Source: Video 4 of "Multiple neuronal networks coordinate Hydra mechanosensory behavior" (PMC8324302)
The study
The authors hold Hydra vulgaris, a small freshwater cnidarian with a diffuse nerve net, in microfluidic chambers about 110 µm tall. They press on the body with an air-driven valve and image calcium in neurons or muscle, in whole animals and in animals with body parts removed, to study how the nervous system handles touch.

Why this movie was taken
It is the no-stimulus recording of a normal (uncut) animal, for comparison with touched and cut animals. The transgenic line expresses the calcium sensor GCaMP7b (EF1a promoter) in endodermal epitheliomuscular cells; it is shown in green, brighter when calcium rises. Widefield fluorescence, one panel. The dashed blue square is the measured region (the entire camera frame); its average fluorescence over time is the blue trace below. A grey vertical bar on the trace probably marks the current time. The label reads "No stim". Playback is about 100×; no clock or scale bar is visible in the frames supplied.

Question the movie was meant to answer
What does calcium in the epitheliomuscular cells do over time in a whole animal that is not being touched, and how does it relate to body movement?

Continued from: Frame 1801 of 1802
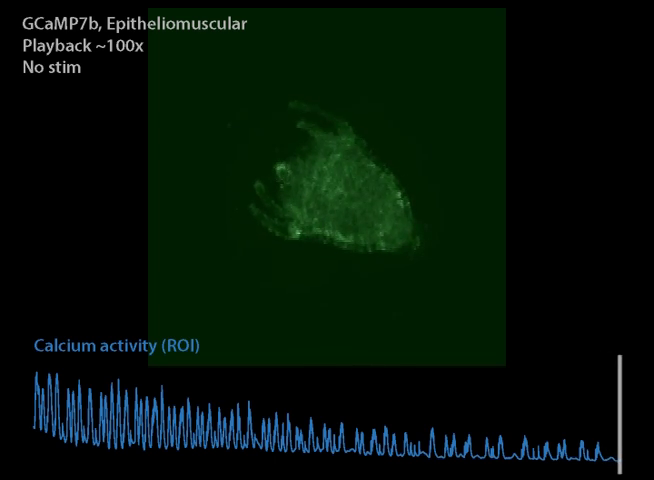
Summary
Hydra's body is a tube of muscular epithelial cells. The endodermal cells, which carry GCaMP7b, have circular fibres; the unlabelled ectoderm's lengthwise fibres shorten the animal. No clock is shown, so times are frame numbers; if this movie spans about 100 min, as the stimulus timing of its touched counterpart implies, one frame is about 3.3 s.

The endoderm alternated between quiet periods with local patches (frame 1) and calcium pulses with shortened tentacles, often with a broader, shorter column (frames 261, 629, 1393, 1433). Recoveries usually followed one order: calcium fell, then the column slimmed and the tentacles extended (frames 241–249, 261–269, 1325–1389).

About 59 large pulses occurred: 20, 18, 13 and 8 in successive quarters, or from about 0.8 to 0.3 per minute. Trace peaks shrank to about a third, along with a falling baseline, so bleaching probably contributed; the pictures do not dim equally, so their contrast was probably adjusted. Late pulses still lit the whole column, so coupling or drive could still recruit it. In other work the nerve net drives such contractions [PMC8144215]; no neurons were imaged here.

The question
The movie answers this partly. In an untouched animal, epitheliomuscular calcium pulses spontaneously and repeatedly, becoming sparser. Large rises usually accompany tentacle and column shortening (frames 229–241, 249–261, 1389–1393, 1429–1433), and relaxation follows the calcium fall. The match is not fixed: in some strong pulses tentacles stayed fairly long (frames 209, 317), and in some the column glowed while still slim and shortened a few frames later (frames 893–897, 1141–1145). Local signals, such as the oral band before frame 1801, often come without obvious contraction, and tentacles can shorten while the column stays dim (frames 1645–1661).

The movie cannot show that endodermal calcium causes the shortening, because the lengthwise ectodermal fibres are unlabelled. Whole-frame averaging mixes local and body-wide activity, bleaching confounds peak size, and one animal gives no reliable normal rate for comparison with touched or cut animals.

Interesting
1. Pulses become less frequent. The animal may be settling after loading, adapting to the imaging light (in other work, blue excitation light activates neurons at the tentacle bases before contraction [PMC8144215]), or tiring. The touched whole animal of this study also slows and its peaks shrink, so the decline is not special to being left alone. The slowing is fairly certain; its cause is not. Vary light dose and the wait after loading, and record neurons at the same time.

2. The foot brightens more than the column average in nearly every pulse, even when patches began at the oral end (frames 1389–1393, 1429–1433); other pulses start with a foot patch on a slim column (frames 105, 205, 569, 889). In other work the foot's neurons can fire first and alone as a contraction burst begins [PMC8144215], which could explain these starts, as could a fast wave; bunched tissue may add to the glow. The pattern is reliable, the explanation uncertain. Image faster with a calcium-insensitive reference, and remove the foot or block gap junctions.

3. One thin tentacle, apparently the same each time, shortened late, when column calcium was at its peak or already falling (frames 629–633, 945–949, 1337–1341, 1685–1689). Its drive may arrive late, or its thin tissue may build tension slowly. I am fairly sure of the delay. Label both layers with different calcium sensors and measure each tentacle's length and calcium.

